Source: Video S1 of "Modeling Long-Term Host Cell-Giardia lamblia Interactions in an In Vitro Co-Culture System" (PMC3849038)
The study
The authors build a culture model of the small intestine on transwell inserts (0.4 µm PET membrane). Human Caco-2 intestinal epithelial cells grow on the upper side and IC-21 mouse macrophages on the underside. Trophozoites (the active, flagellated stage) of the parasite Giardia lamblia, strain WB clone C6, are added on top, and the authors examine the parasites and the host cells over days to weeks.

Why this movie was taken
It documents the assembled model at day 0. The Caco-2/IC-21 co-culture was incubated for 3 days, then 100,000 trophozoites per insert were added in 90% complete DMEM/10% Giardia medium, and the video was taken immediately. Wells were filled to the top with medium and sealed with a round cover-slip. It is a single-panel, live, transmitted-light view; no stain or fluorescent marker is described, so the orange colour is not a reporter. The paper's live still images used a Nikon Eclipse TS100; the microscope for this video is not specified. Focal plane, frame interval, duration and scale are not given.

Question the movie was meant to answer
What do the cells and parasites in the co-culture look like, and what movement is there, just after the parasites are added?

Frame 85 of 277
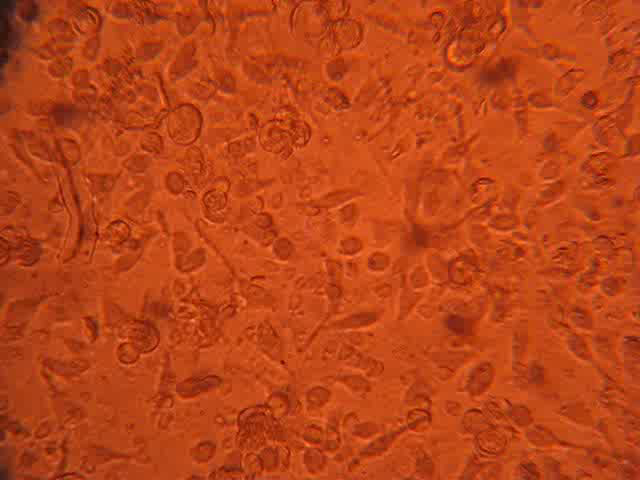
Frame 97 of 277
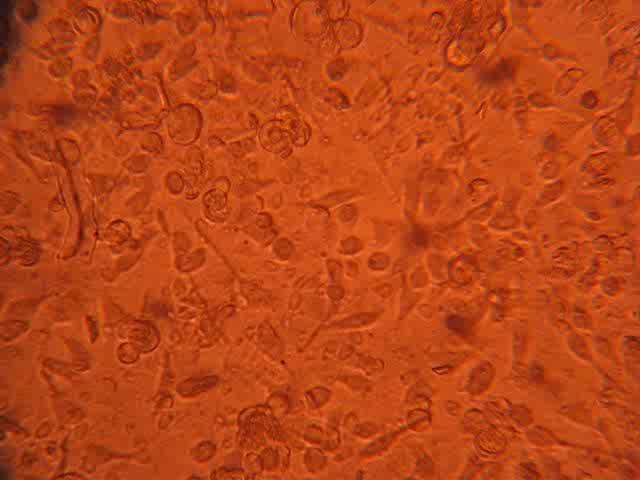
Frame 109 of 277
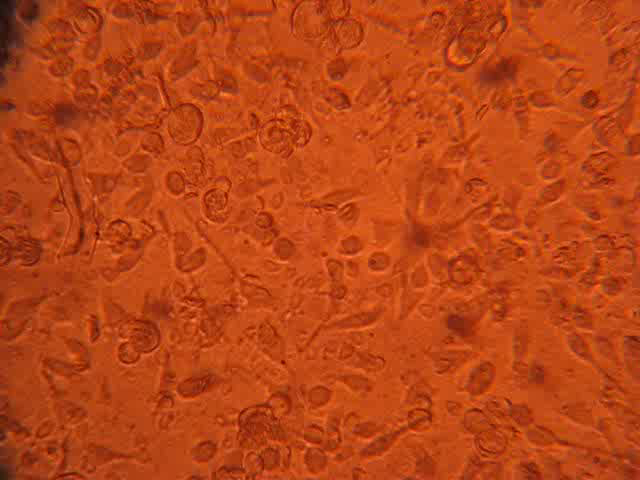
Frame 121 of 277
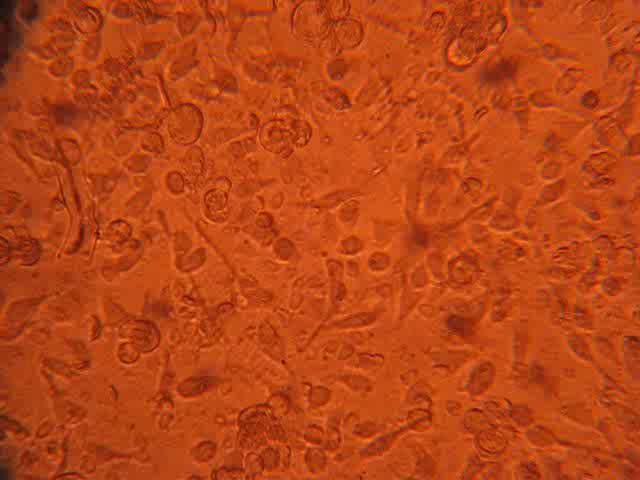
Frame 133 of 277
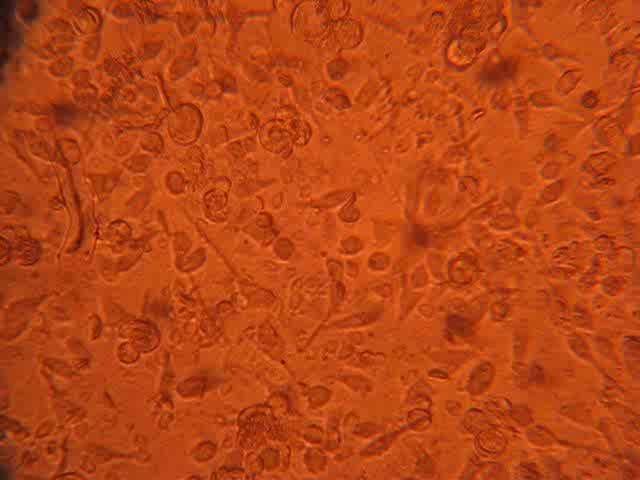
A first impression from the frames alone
A body appears on the strand, stays for the rest of the movie, and changes from pointed to a round ring. Seen: no clear body lies at this place through frame 64. A small dark pointed body is present by about frame 85. It keeps its place to frame 277 while its outline changes from a wedge (about 85-174) to a compact ring (clear by 221-277). Free travellers turn edge-on about every 9-12 frames, whereas this one shows no comparable repeated flipping in the sampled frames. Inference: this is one of the better candidates for a trophozoite settling on a surface, with the slow rounding as tilt toward face-on. A bleb growing from the strand, which would be a host change, is the main alternative. The notes mention it only once, as a body that does not move.

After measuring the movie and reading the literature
A side arm on a strand becomes round
At one place in one movie, a dark arm already lying against a long strand in the first frame slowly becomes a small ring; no parasite is seen swimming in, but whether the ring is part of a host cell or an already attached parasite is undecided.

What cannot be settled comes first. There is one body, on one strand, in one movie, with no label, no time base and no parasite-free film. Its identity needs a membrane or disc label. The one available test of whether it behaves like passive host material came out against that view.

The first reader saw a body appear at about frame 79. The end state is real: by frame 276 a compact ring, about 15 by 13 px, lies against the strand. The appearance is not. A dark oblique arm touches the strand there in frame 1. Its dark band is continuous in the kymograph, it darkens without an arrival step, and no body crosses the clear ground beside it, although the difference map shows other bodies travelling. So in 1 of 1 case there was no landing during the film.

The arm turns into an open wedge and then a ring. Its lower edge drifts about 6 px upward and its upper edge about 4-5 px. About 6% of ridges elsewhere drift as much, and the two edges approach by only about 3 px. Whole-field sharpness is flat, so a general refocus is not the cause.

I first favoured a host flap closing up. On checking, I had left out a contrary measurement: the body's frame-to-frame change doubles and nears that of a travelling parasite, while a static cell stays quiet. Against places of similar contrast, the body goes from quieter than 97% of them early to more restless than 93% at frames 200-240, then back near the middle. It passes their 90th percentile in only 1 of 6 periods. Single frames show an inner dark bar shifting within a fixed outline. The file's 8-px blocks and 12-frame refresh blur this evidence, but it fits a live parasite rocking in place.

I therefore narrow the claim. A host process that curls up is only slightly favoured (0.45) over a trophozoite already attached before filming (0.35). Supporting change at the strand's far margin is visual only. Cause and mechanism are untested.

All live images of the infected co-culture in the source paper were viewed, and neither they nor the text read describe the event. Fast attachment of Giardia to glass (PMC3150270) and rounding of cells after partial loss of adhesion (PMC10165398) are known. What is left is one ambiguous example, of low interest.

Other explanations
(1) A trophozoite already attached at frame 1 that slowly tilts and rocks in place: about 0.35, raised. For: the rise in frame-to-frame change, the inner bar that shifts inside a fixed outline, and a small closed ring. Against: the whole change takes about 200 frames while a swimmer flips within a few; very low activity in frames 24-60 (0.22, below 97% of 122 controls), though the codec may skip faint detail; the early outline is an open wedge. This is close to the first reader's idea of a settled parasite, without the arrival. (2) A trophozoite that swims in at about frame 79: about 0.03; no track and a continuous dark band, while the difference map shows other travelling bodies. (3) A new bleb from the strand beside an unrelated arm or shadow: about 0.08; a faint shadow persists under the ring. (4) Local focus or codec effect: about 0.09; global focus is flat, but one object's height can change and blocks refresh unevenly.

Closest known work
PMC3150270 (opened, passages) is nearest for the parasite reading: trophozoites skim and attach to glass in under one to several seconds, with flagella beating during attachment. Same organism; here no skimming is seen and there is no time base. PMC10165398 (opened, passages) is nearest for the host reading: HeLa cells gradually round over 15 minutes after partial de-adhesion; same general kind of change, different cell and trigger, whole cell rather than a side arm. PMC3782453 (opened, passages): blebs expand and retract along macrophage processes over minutes; other parasite. PMC6055019 (opened, passages): transcription in Caco-2 with Giardia at 1.5-4.5 h; no live event in the passages read. PMC4766498 (abstract opening only): edge protrusion and retraction. Left as new: only this single unlabelled example.

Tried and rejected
Automatic swimmer linking gave no usable tracks; the time-coded difference map replaced it. Patch correlation gave 0.74 for the body, 17th percentile, not diagnostic. The fixed-window lower-edge readout failed in early frames. The far-margin measure was not monotonic. The frame-to-frame activity test went against a passive flap but is limited by codec blocks and few controls. The script in a check ran out of memory.

